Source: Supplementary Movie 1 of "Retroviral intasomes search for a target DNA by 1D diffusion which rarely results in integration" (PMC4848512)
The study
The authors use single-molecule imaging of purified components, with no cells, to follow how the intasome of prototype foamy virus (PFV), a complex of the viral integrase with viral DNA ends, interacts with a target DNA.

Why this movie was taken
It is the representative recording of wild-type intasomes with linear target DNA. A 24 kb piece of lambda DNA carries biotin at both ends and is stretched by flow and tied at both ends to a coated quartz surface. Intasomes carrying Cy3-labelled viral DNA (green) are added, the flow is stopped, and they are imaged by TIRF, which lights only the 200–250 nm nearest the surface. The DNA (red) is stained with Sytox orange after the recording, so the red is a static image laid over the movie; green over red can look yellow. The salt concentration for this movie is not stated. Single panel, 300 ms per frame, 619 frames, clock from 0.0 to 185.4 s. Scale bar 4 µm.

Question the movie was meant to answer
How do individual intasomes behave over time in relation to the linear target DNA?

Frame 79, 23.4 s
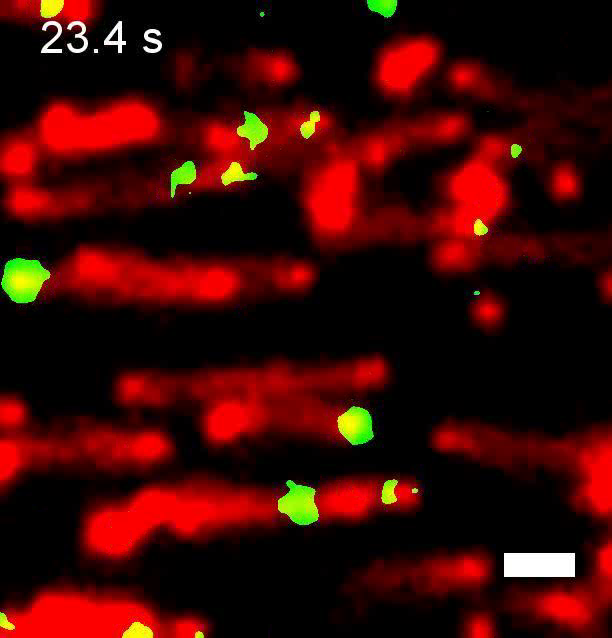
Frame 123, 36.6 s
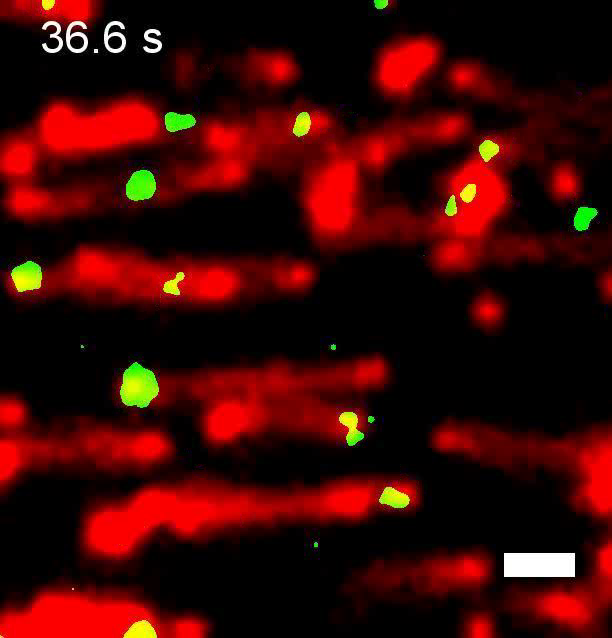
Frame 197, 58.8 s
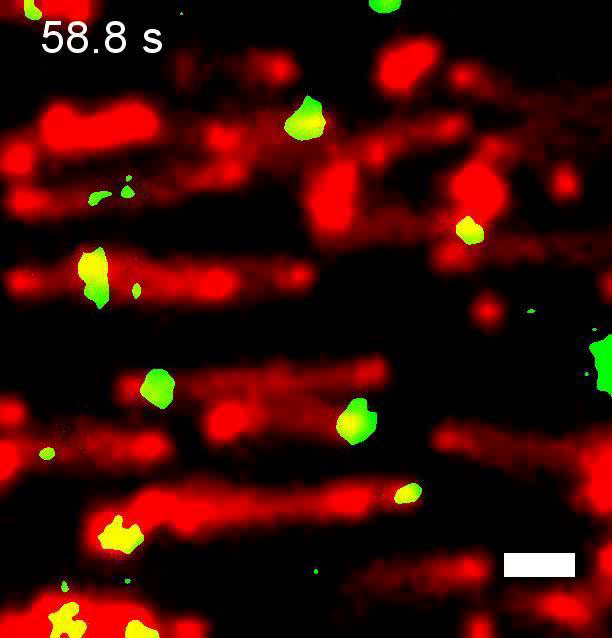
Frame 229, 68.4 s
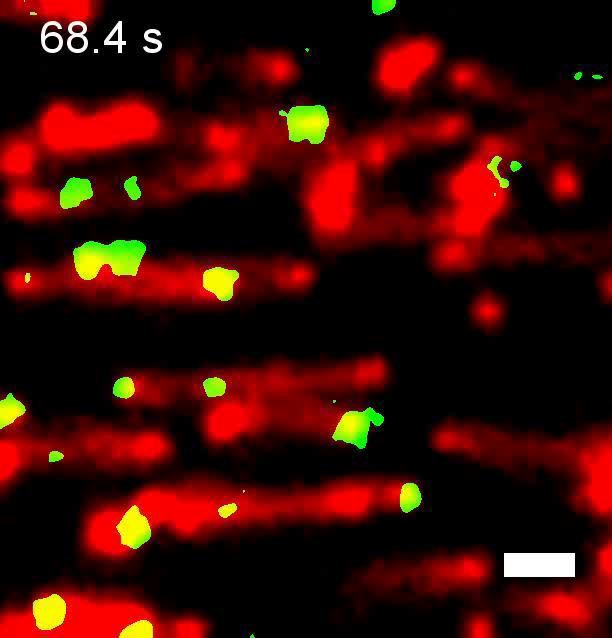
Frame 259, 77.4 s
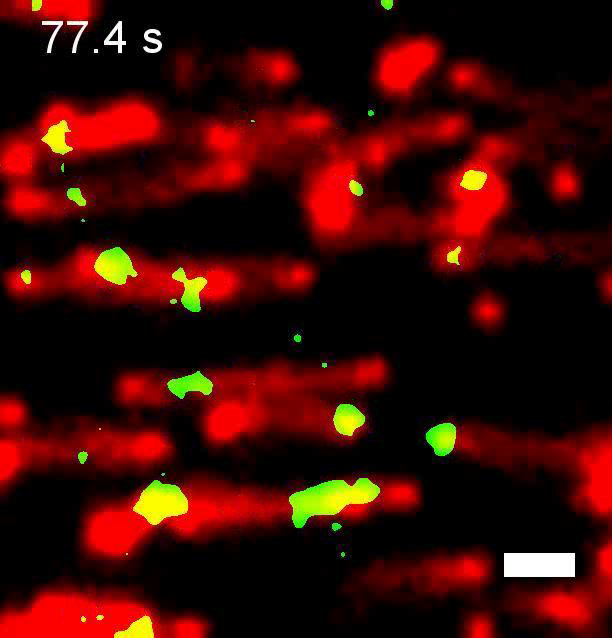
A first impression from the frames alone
Two long pairings on this strand, about three minutes apart, settle at almost the same site. Frames: the first joint signal (4.8 and 10.8 s) and the late bright signal (about 173-185 s) both lie near the strand's right end, within roughly half a micrometre by eye. Single signals revisit this region at 0, 15-26, 84-100, 127-141, 148 and 161 s. Inference: the DNA site or end may hold complexes together, with no need for mutual affinity. A strand end is also a reflecting boundary where unbiased diffusers can overlap. A nick, a tether point or neighbouring DNA could also hold them. The late single signal may be one brighter complex.

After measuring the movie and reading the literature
One virus complex lingers at the DNA's end
On one DNA strand a viral DNA-inserting complex spends much of the movie near one tethered end, and a second, roaming complex overlaps with it there at the start and at the end, so the two overlaps fall in almost the same place.

What cannot be tested comes first. This is one strand, in one movie, with two long overlaps. The two other movies contain no comparable pair, and no control here can tell why a complex stays near this end.

What is seen is clear. Two green complexes share one stretched DNA. They fuse within about a second of the start, stay overlapped for some 12 s near the right tether and part. The roamer then wanders over most of the strand. From 160 s two complexes overlap again, reopen several times until 171 s, and remain unresolved to the end of the film. In 2 of 2 cases the settled overlap lies at the same place, x=226.4 and 229.4 px. The late overlap first sits 13 px to the left and later drifts, so it is not pinned. Its area matches two complexes.

The coincidence needs no special pairing site. A single spot occupies the same place through much of the interval (mean x=225.2), so one partner is resident and any overlap happens where it sits. Linking without any position rule keeps 3 of 3 right-hand tracks there. Two of the three are slow and confined; the first is not clearly so, and the roamer has one equally confined stretch in mid-strand. No spot is there at about 34-80 s, so the resident may be more than one molecule.

Simulated complexes without attraction produce overlaps this long and this frequent. The full pattern occurs in 17-26% of runs if the resident is held, about 3-5% if both are equally mobile, and 10-12% if the resident is merely slow and the two cannot pass. Held and slow are thus not separated.

I withdraw my earlier suggestion that ends in general retain complexes. Only 3 of 9 usable strand ends in this movie are enriched more than twofold, 4 of 9 are depleted, and long stays also occur in strand interiors. Brighter TIRF excitation near tethers, the coated surface, the biotin-NeutrAvidin block and a nick at this end are all untested.

The source paper mentions multiple intasomes on DNA and pools lifetimes and diffusion (Supplementary Figs 6 and 7), without position or encounters. Its low-salt lifetimes make stays of tens of seconds ordinary. The nearest paper, PMC10624929, already proposes that blocked ends trap sliding PFV intasomes. What remains new is small: one spatial record of it with a second complex present. The printed scale bar appears about 2.7 times too generous.

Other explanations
(1) Unbiased diffusion with a reflecting end. If both are equally mobile: FOR, long overlaps are common (two or more in 60-76% of runs). AGAINST, staying within 57 px of the end at 83-160 s happens in 0.1-5.7% and the pattern in about 1-5%. If the resident is slow (D=15-22) and cannot pass the roamer: stay 36-52%, pattern 10-12%; passing allowed: 22% and 7%. NOT excluded; about 35% as the reason the resident stays, and compatible with the best explanation.

(2) Mutual affinity. FOR: 13.8 s unresolved at the end. AGAINST: the pair reopens at 5 or more sampled times at 160-171 s and non-interacting walkers give such overlaps routinely. Not needed, not excluded; about 7%.

(3) Nick or gap near this end. FOR: PFV intasomes bind nicks and gaps; the left end of the same strand kept nothing (enrichment 0.08), and end retention is not general, so a feature of this one end is possible. AGAINST: no direct evidence; three strands have an enriched end. About 10%.

(4) Neighbouring DNA. The strand above has a bead about 35 px away, but the settled signal's y is 171-174. About 5%.

(5) One brighter late complex. Resolved splits and summed areas argue against. Under 5%.

(6) Detection bias: TIRF is brighter near tethers. FOR: S5 fades in mid-strand (116 against about 1030 px). AGAINST here: the roamer is well seen in mid-strand. A partial contributor to the end counts.

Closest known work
Nearest: PMC10624929 (opened in passages). PFV intasomes are proposed to slide off open DNA ends; blocking the end increases binding at a gap; nicks and gaps are bound specifically. Same: a blocked end keeps a sliding intasome on the DNA. Differs: short DNA, FRET, no spatial map, no pairs, and no retention at the terminus.

PMC4848512 (source, opened): same movie, 1D diffusion and multiple complexes; no encounters or end analysis found.

PMC13020977 (opened in passages): MMTV intasomes on 24 kb DNA diffuse singly at 50-100 pM and form immobile aggregates and filaments at 2 nM; here the pair stays mobile and separates.

PMC6333793 (abstract; passages): PFV intasome aggregation; no encounters on DNA in what was read.

PMC3936710, PMC7069974 (abstracts only): other proteins' 1D search and pausing.

LEFT AS NEW: one spatial record, on 1 strand, of a long-staying PFV complex near a tethered end overlapped twice by a second one.

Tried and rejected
The 'same site' as evidence of a pairing-specific site: rejected, since solo spots occupy it.

Ends retaining complexes as a general rule (my first draft): rejected. Signal enrichment per end was S2 left 0.08, right 3.14; S3 left 2.58 (surface-stuck), right 0.01; S5 left 4.92, right 0.38; S6 left 0.01, right 4.44; S7 left 1.20, right 0.91. Interior windows also have runs of 10 s or more (10 of 15), and the most-occupied window of S7 is interior (0.65).

Lower mobility at ends in general: not supported. S5 at its left end is slow at 36-58 s (MSD 19/43 at 1/3 samples) but not at 80-129 s (141/224, against 112-150/234-287 at 60-78 and 130-147 s). A free walker would stay near S5 left that long in 5-34% of runs; near S6 right in 0-0.4%. The roamer's mobility does not change steadily with position.

Surface-stuck spot, strand above, repeated frames: rejected. Long mid-strand pairing on this strand: only isolated large masks or short runs. Printed scale bar: not used; roamer D would be 0.33 by the bar, above every value in Fig. 3d, and 0.045 µm²/s with the 167 nm pixel. A window script failed, rerun in a check.

